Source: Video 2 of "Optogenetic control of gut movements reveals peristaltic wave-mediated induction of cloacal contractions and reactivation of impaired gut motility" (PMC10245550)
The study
The authors electroporate channelrhodopsin-2 (ChR2) variants into the tissue that forms the gut muscle layer of chicken embryos, dissect the gut at embryonic day 12, and film its movements ex vivo while giving local blue light.

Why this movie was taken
It tests wild-type ChR2, fused to mCherry and expressed in the muscle layer of hindgut and cloaca. The view is a single greyscale panel; no structures are labelled in the frames supplied. The white-outlined rod is the optical fibre, aimed at the middle of the hindgut. Images were taken at two per second, before (control) and during irradiation (470 nm; 20-ms pulses at 5 Hz for 2 s, once every minute). The printed clock (min:sec) reads 00:00 in the first frame and 01:45 in the last; the fibre position differs slightly between them, and whether the clock restarts between recordings is unsure. No scale bar is visible.

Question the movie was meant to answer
How do the hindgut and cloaca move before and during local blue light, and does any movement relate to the light or the fibre position?

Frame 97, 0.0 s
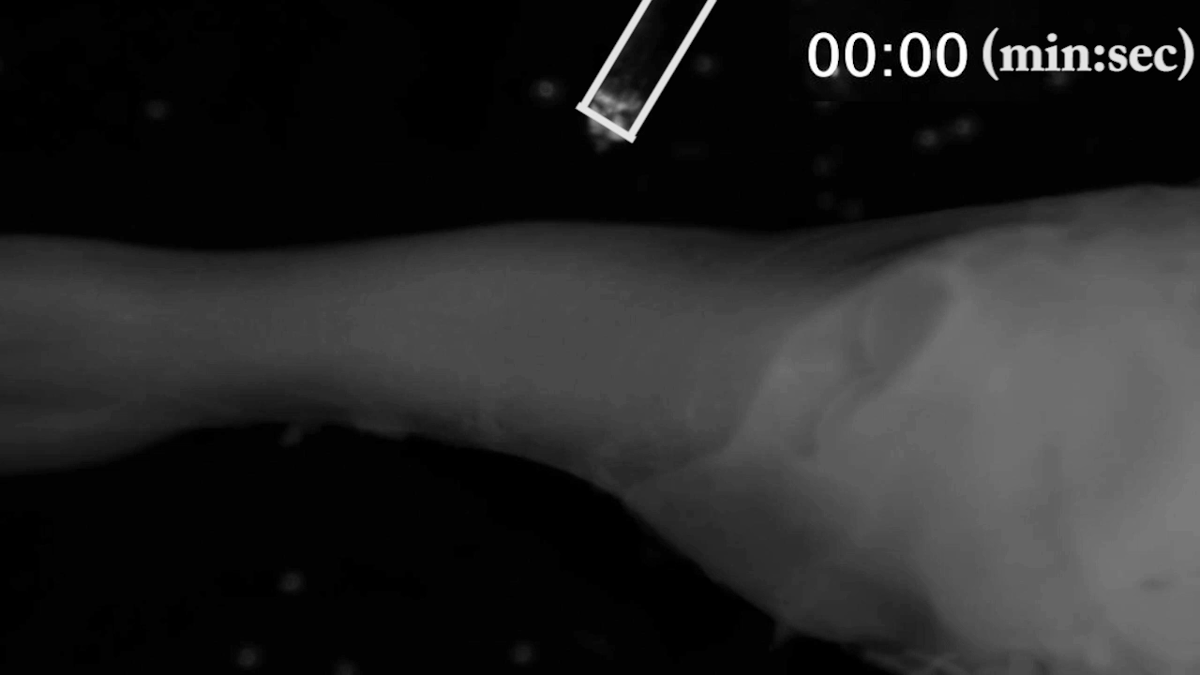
The embryonic hindgut runs as a muscular tube into a much broader chamber, almost certainly the cloaca, the shared outlet of the gut and urogenital tracts. In its wall, circular smooth muscle narrows the tube. In gut generally, interstitial cells of Cajal pace this muscle, gap junctions and calcium entry help spread excitation, and enteric neurons modulate it. In other work on chick gut at this age, blocking neural activity leaves the number of travelling contractions unchanged but scatters where they start, and a wave reaching the end of the hindgut is usually followed by an abrupt cloacal contraction (PMC8874353).

The experiment adds an artificial trigger. ChR2 is a cation channel opened by blue light, so it should depolarise expressing muscle-layer cells, open voltage-gated calcium channels and start a contraction beneath the fibre. The test is whether that contraction stays local, travels as a wave, or is followed by movement of the cloaca, against a background of spontaneous activity.

At this instant the hindgut is slimmer a little way oral to the fibre than on either side, and it widens again toward the cloaca. That waist could be a ring of contracting muscle or simply the resting shape; one frame cannot separate them. The cloaca is broad, with no obvious constriction. The fibre tip lies beside the mid-hindgut without touching it. The opening title card reads "Pre-Photo", so this is the control recording without light. The greyscale reveals tissue form, not which cells carry ChR2-mCherry.

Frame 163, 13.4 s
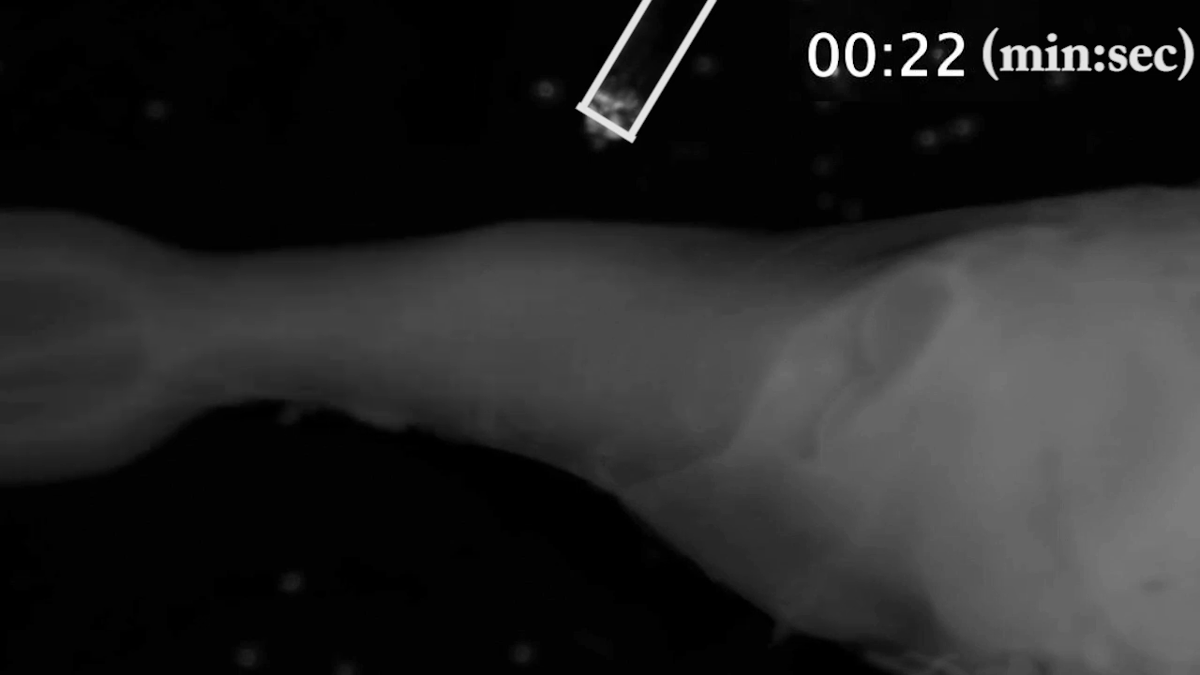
The oral hindgut is filling with fluid, probably pushed ahead of a spontaneous contraction approaching from farther up the gut. By the printed clock the tube was almost still until about 00:14; a faint dark lumen showed near its oral end at 00:18. By 00:22 that segment has ballooned on both sides, and its open lumen, crossed by lengthwise streaks that are probably mucosal folds, ends in a rounded front against the waist.

The waist's long quiet suggests that it was mostly resting shape, but it has now drawn in further on one side, which suggests that circular muscle there is tightening. That could be an early response to stretch or part of the same excitation; a squeezing ring upstream would lie outside the view, so the wave's direction is inferred.

The segment beside the fibre and the cloaca hardly change, and no light is evident. Activity beginning away from the fibre fits intrinsic pacing better than ChR2 activation.

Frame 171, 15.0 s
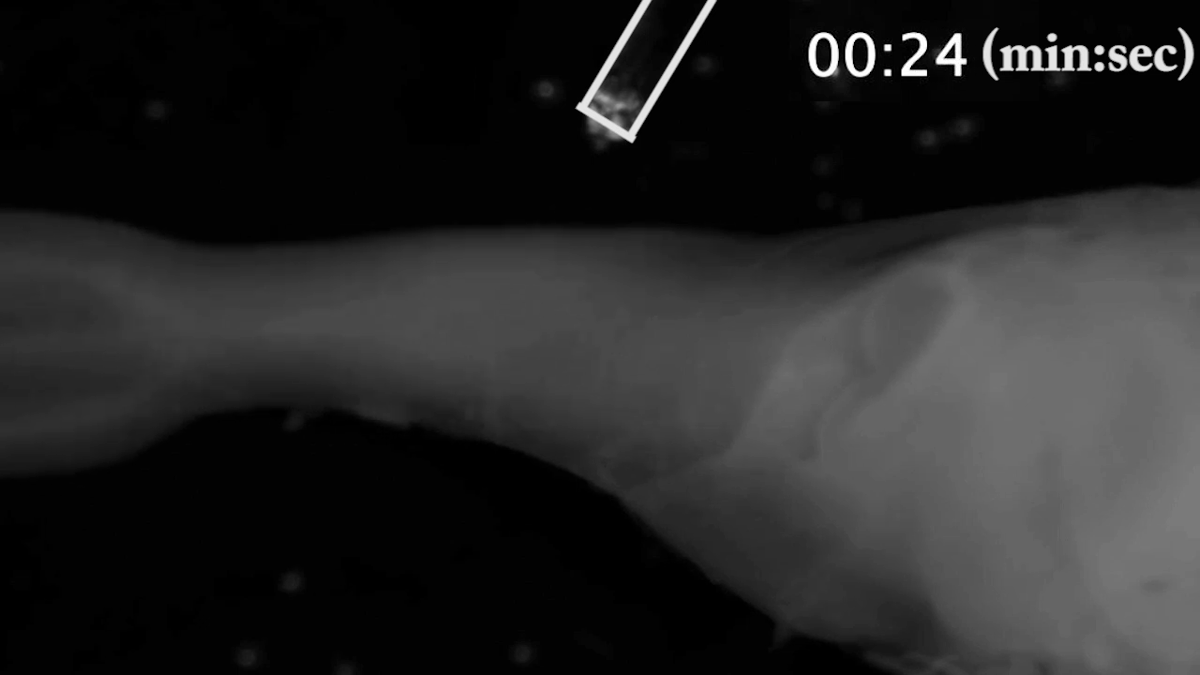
The narrowing in the hindgut wall appears to be moving toward the cloaca, as expected if excitation is passing through successive bands of circular muscle. The flank facing the fibre draws in first at its oral shoulder, then flattens farther toward the cloaca. Behind it, the waist and then the oral shoulder widen again slightly by 00:24, suggesting that this muscle is relaxing.

The swollen oral segment shrinks a little and its rounded lumen front becomes more tapered. Some fluid may therefore be entering the reopening waist, although no open lumen is yet clear there. This coordinated sequence makes active tightening more likely than passive deformation in the earlier narrowing, but the movement is shallow and tissue tilt could contribute.

The cloaca barely changes. The narrowing reaches the region near the fibre from the oral side, with no visible light pulse, so a spontaneous wave remains more likely than ChR2-triggered contraction.

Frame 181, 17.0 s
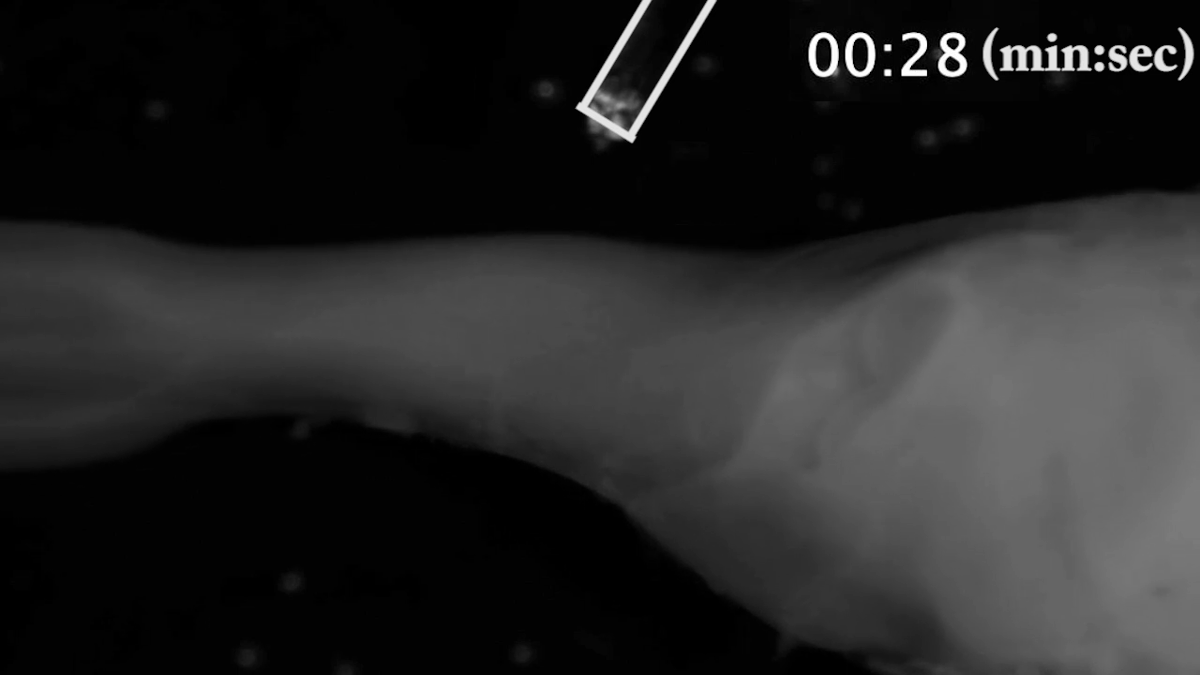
The cloaca has probably just contracted as the spontaneous wave arrived, and is now letting go. After 00:24 the hindgut stops changing band by band: at 00:25 the mid-hindgut, the junction and the visible cloaca all start to move together, away from the fibre, while the hindgut is also drawn toward the cloaca. The pull peaks at about 00:26 and is roughly half undone by 00:28. Specks on the waist wall travel about a tenth of the waist's width, and the flank facing the fibre dips deepest where the tube joins the cloaca.

A travelling ring would reach these places in turn, so a simultaneous start fits a tug better. In other work on E12 gut, the cloaca contracts acutely when a hindgut wave reaches its end and draws the attached hindgut with it, and the tug disappears once the cloaca is cut away (PMC8874353). Here folds inside the cloaca also shift by different amounts, so it is deforming as well as moving, although no ring appears on its visible border and much of it lies out of view. The distal tube narrows slightly too, so circular muscle at the junction may add to the dip.

Behind it the oral segment continues to shrink. This is baseline, so a natural wave alone can apparently trigger the response.

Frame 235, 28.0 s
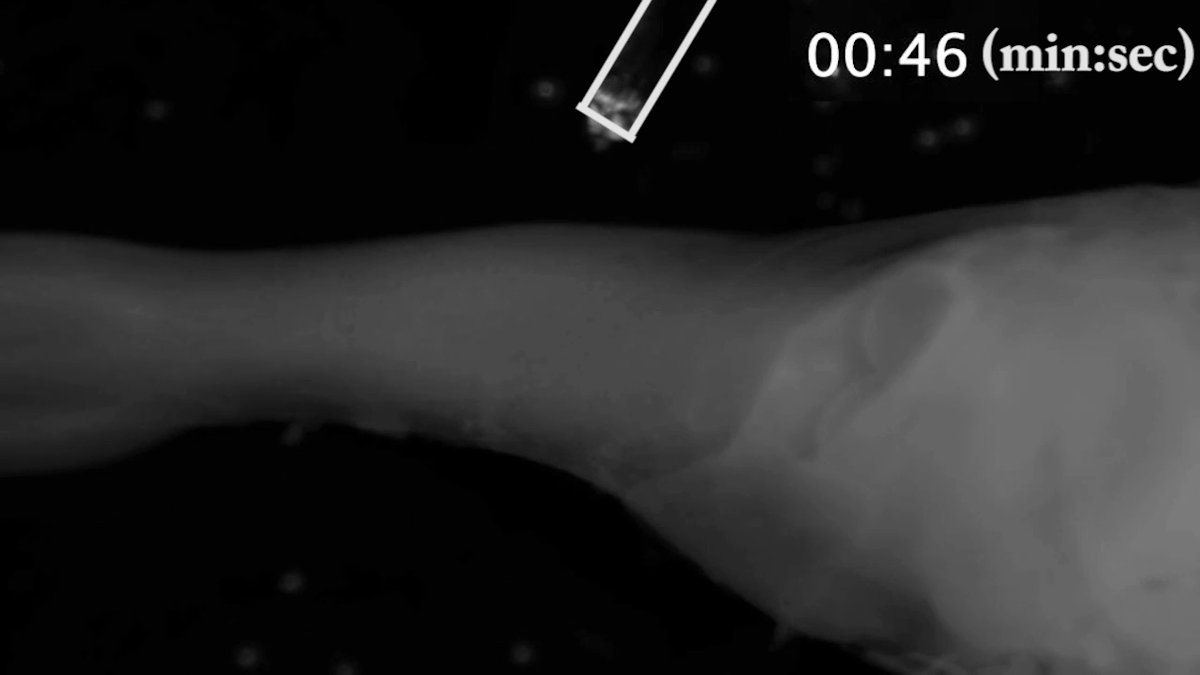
The hindgut and cloaca are relaxing after the wave and the pull that ended it, and no new contraction starts. The preparation drifts back toward the fibre and the wall specks return orally, fast at first and then slowly; most of the junction's dip is gone by about 00:37, and little changes from then to 00:46. The mid-hindgut beside the fibre also becomes slightly fuller. Probably calcium is falling in the muscle as its channels close and calcium is pumped away, so the tissue recoils elastically. This slowing return to nearly the starting position supports a brief muscular tug rather than lasting displacement of the tissue.

The oral segment slims further and its lumen outline fades, but the waist remains. Some fluid may have passed into the fuller mid-hindgut, yet without a visible open lumen through the waist, drainage back orally is equally possible.

The folds inside the cloaca settle back along with the hindgut, as expected if its probable contraction is ending, and it makes no second one. In this recording without light, this is the quiet interval between waves, a useful baseline for judging any later light response.

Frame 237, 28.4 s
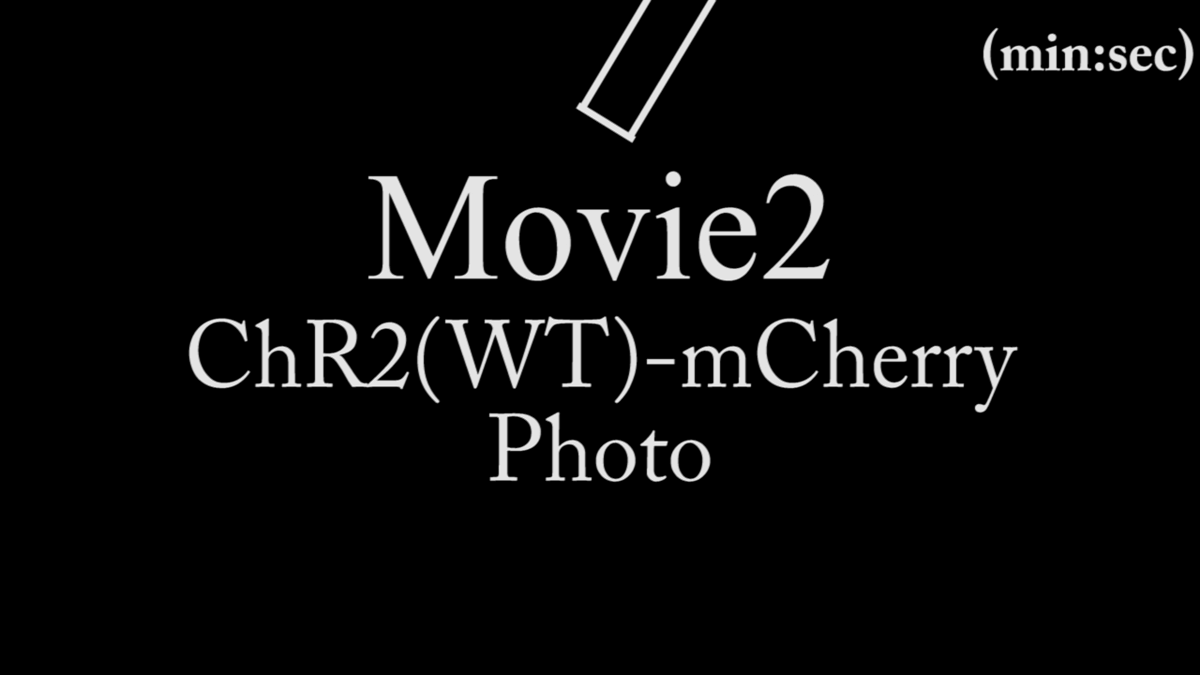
The hindgut is out of view: a title card reading "Photo" replaces it, so no tissue response can be read here. The card presumably opens the irradiation recording, which strengthens the earlier reading that the wave entering from the oral side was spontaneous, without light. The time between recordings is unknown, so the relaxed gut at 00:46 need not be the state in which irradiation begins.

From other work, wild-type ChR2 closes within tens of milliseconds after light ends. Each 20-ms pulse should therefore depolarise expressing cells only briefly, and contraction probably depends on those depolarisations opening voltage-gated calcium channels, with calcium perhaps building up over the 2-s train. A light-driven contraction should begin in the mid-hindgut beside the fibre soon after a train and recur with later trains. A narrowing that arrives from the oral end would again favour intrinsic pacing.

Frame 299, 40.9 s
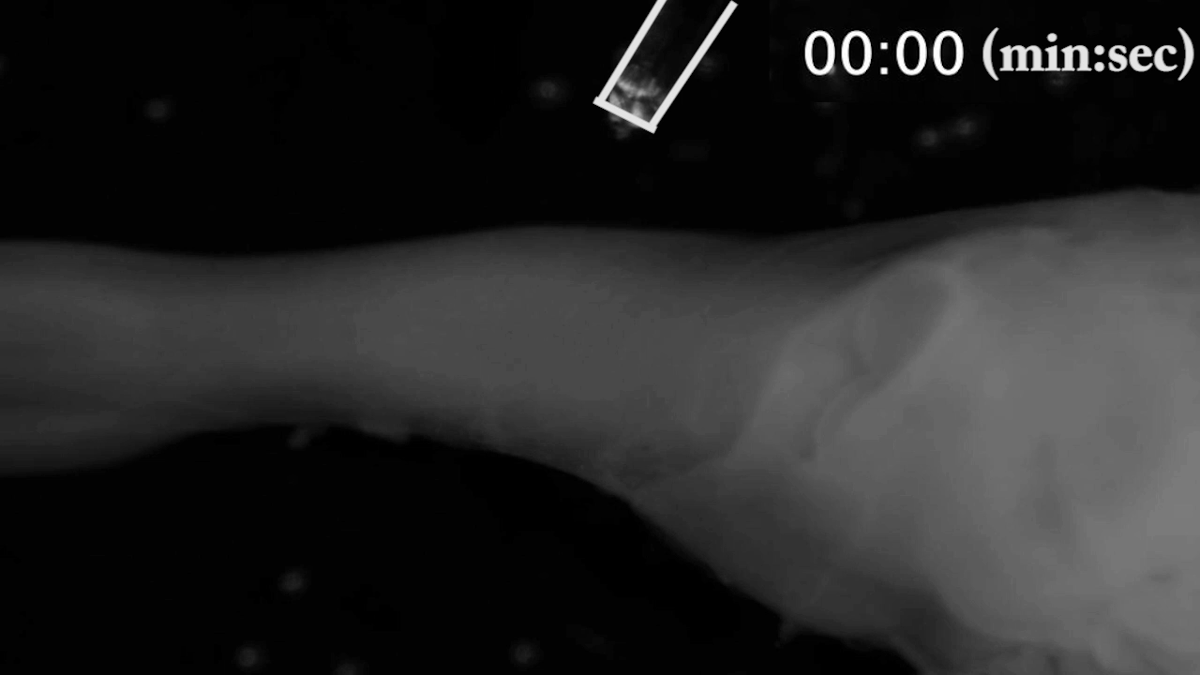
The hindgut starts the irradiation recording with its muscle in no obviously contracted state. The clock has restarted at 00:00, so this is a new recording and cannot be read as a continuation of the baseline relaxation. The mid-hindgut beside the fibre is full and gently convex, the cloaca is broad and unconstricted, and the waist persists oral to the fibre, which supports its being mainly resting shape. The oral segment is wider than the waist and has faint lengthwise shading, so it probably holds some fluid; one frame cannot show whether it is filling or emptying.

The fibre tip has bright speckle, but the neighbouring wall is no brighter, so this could be scattered illumination and does not establish a blue pulse. ChR2-expressing muscle may therefore be still unstimulated. This shape is the reference: tightening that starts in the mid-hindgut would favour the light, whereas oral swelling followed by a narrowing toward the cloaca would repeat the spontaneous pattern.

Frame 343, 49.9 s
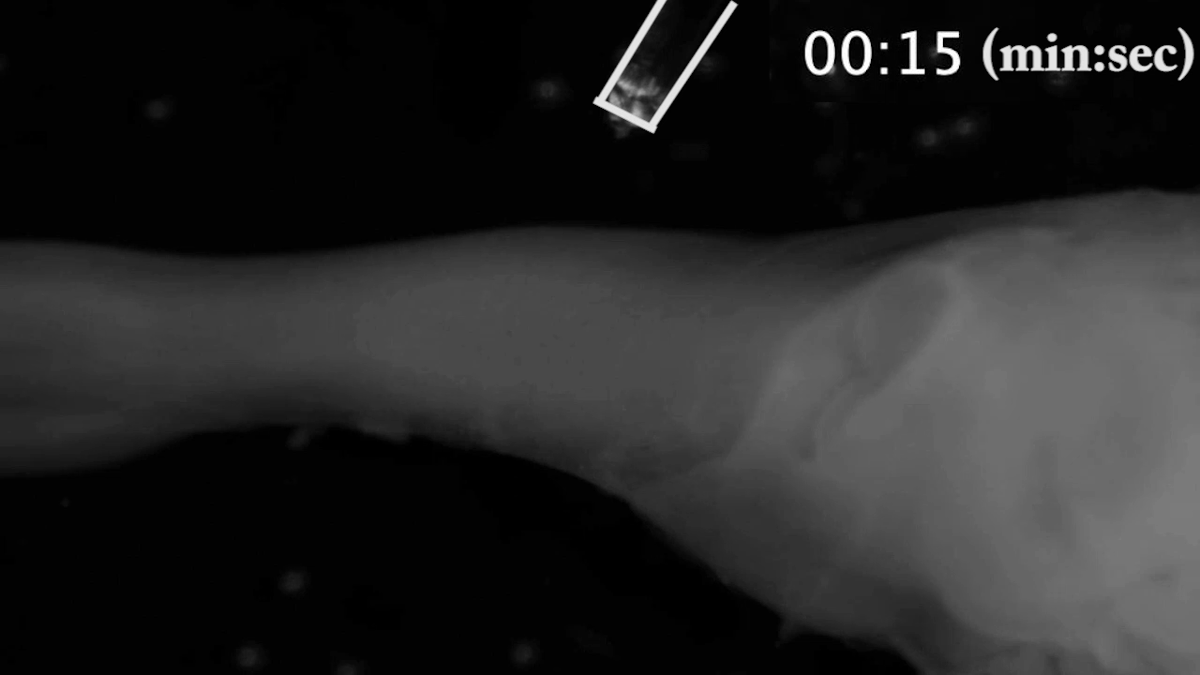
The hindgut and cloaca stay at rest through the first 15 s of this recording. The mid-hindgut beside the fibre keeps its full, convex outline, the waist neither tightens nor opens, and the junction with the cloaca shows no indentation. The oral segment also holds its width, so it is neither filling nor emptying appreciably, and no spontaneous wave is visibly arriving. Circular muscle is therefore probably between bouts of excitation, with too little calcium entry to shorten it visibly, much like the quiet opening of the baseline.

This stillness does not yet test ChR2. The speckle at the fibre tip stays steady, which favours scattered background light over a pulse train, although 20-ms flashes could fall between exposures or be filtered out. Either no train has been given yet, or one has passed without moving the wall. With trains a minute apart, this quiet stretch provides a baseline against which a later contraction can be timed.

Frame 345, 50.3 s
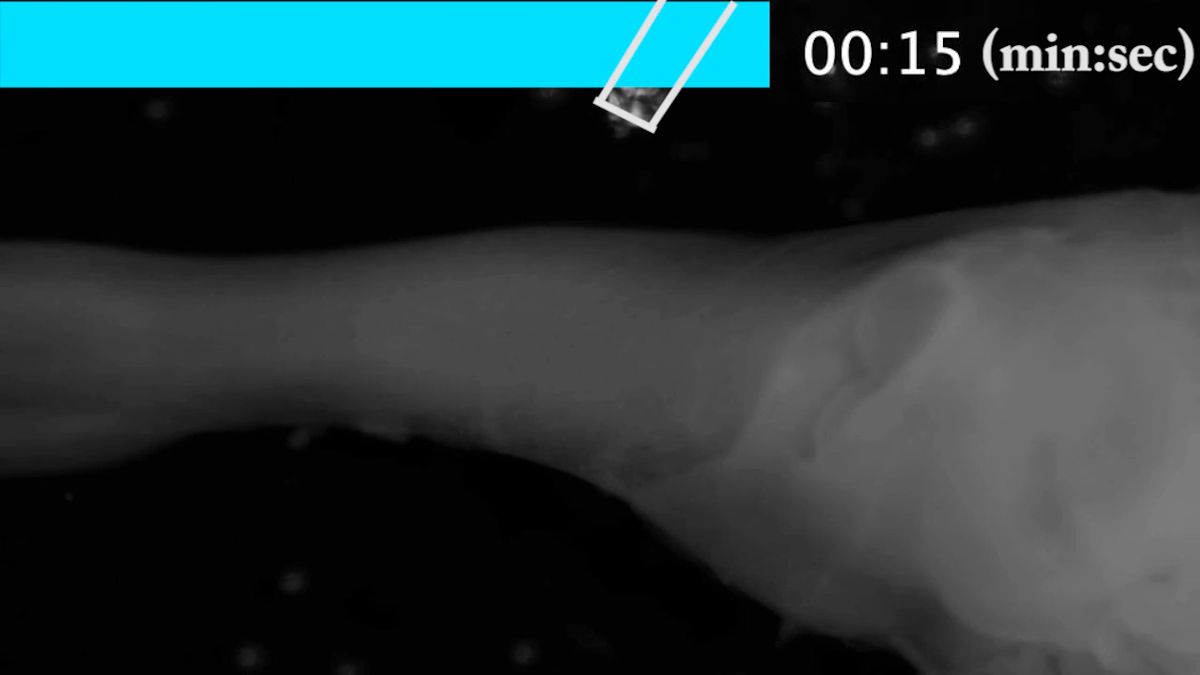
The first marked light train is beginning, and the hindgut has not yet responded. An added bar, presumably the authors' irradiation marker, appears while the clock still reads 00:15. The mid-hindgut beside the fibre keeps its full outline, and the waist, oral segment and cloaca also hold their shape. This makes the preceding 15 s most likely a pre-light baseline rather than a failed response to an earlier train.

ChR2 should open within milliseconds of a pulse, so expressing muscle-layer cells may already be depolarising. Shortening comes later: calcium must enter, bind calmodulin and activate myosin light-chain kinase before smooth muscle develops force, which generally takes a few hundred milliseconds or more. Stillness now is therefore expected and says nothing against ChR2 working. The neighbouring wall is no brighter, so the bar, not visible illumination, times the stimulus. With the gut quiet, a contraction starting beside the fibre within the next few seconds would be hard to attribute to an oncoming oral wave.

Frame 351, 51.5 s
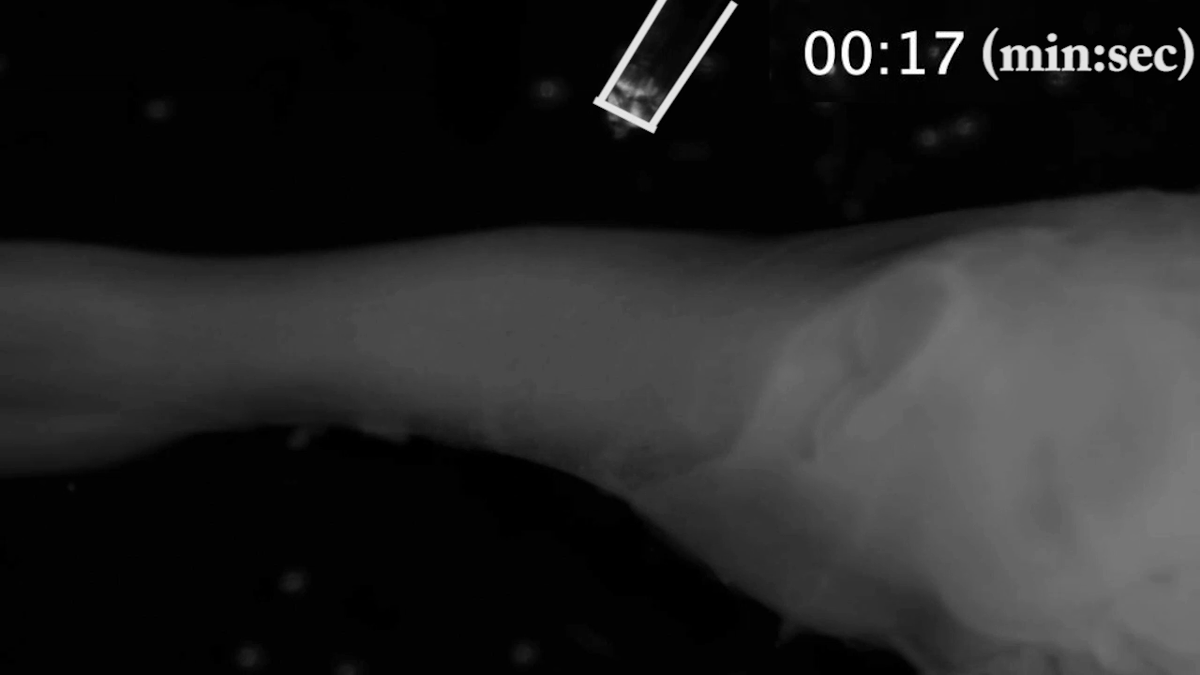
The hindgut muscle has now received its first light train without visibly shortening. At 00:16 the fibre tip flares and the facing wall brightens faintly, so blue light probably did reach the tissue. This corrects my earlier view that only the bar could time the stimulus. Both the flare and the faint brightening are gone by 00:17, as expected if one exposure happened to catch a 20-ms pulse, and the bar then disappears after about 2 s.

Through the train, the mid-hindgut keeps its full outline, and the waist, oral segment and cloaca hold still. Any ChR2 current has probably ended with the light, so a later contraction would depend on what that depolarisation set in motion: calcium already admitted, slow force development, or excitation passed between coupled cells. Embryonic smooth muscle may simply need another second or more to shorten. Alternatively, too few cells were depolarised to threshold, or the muscle was refractory. The next few seconds should help separate delay from failure.

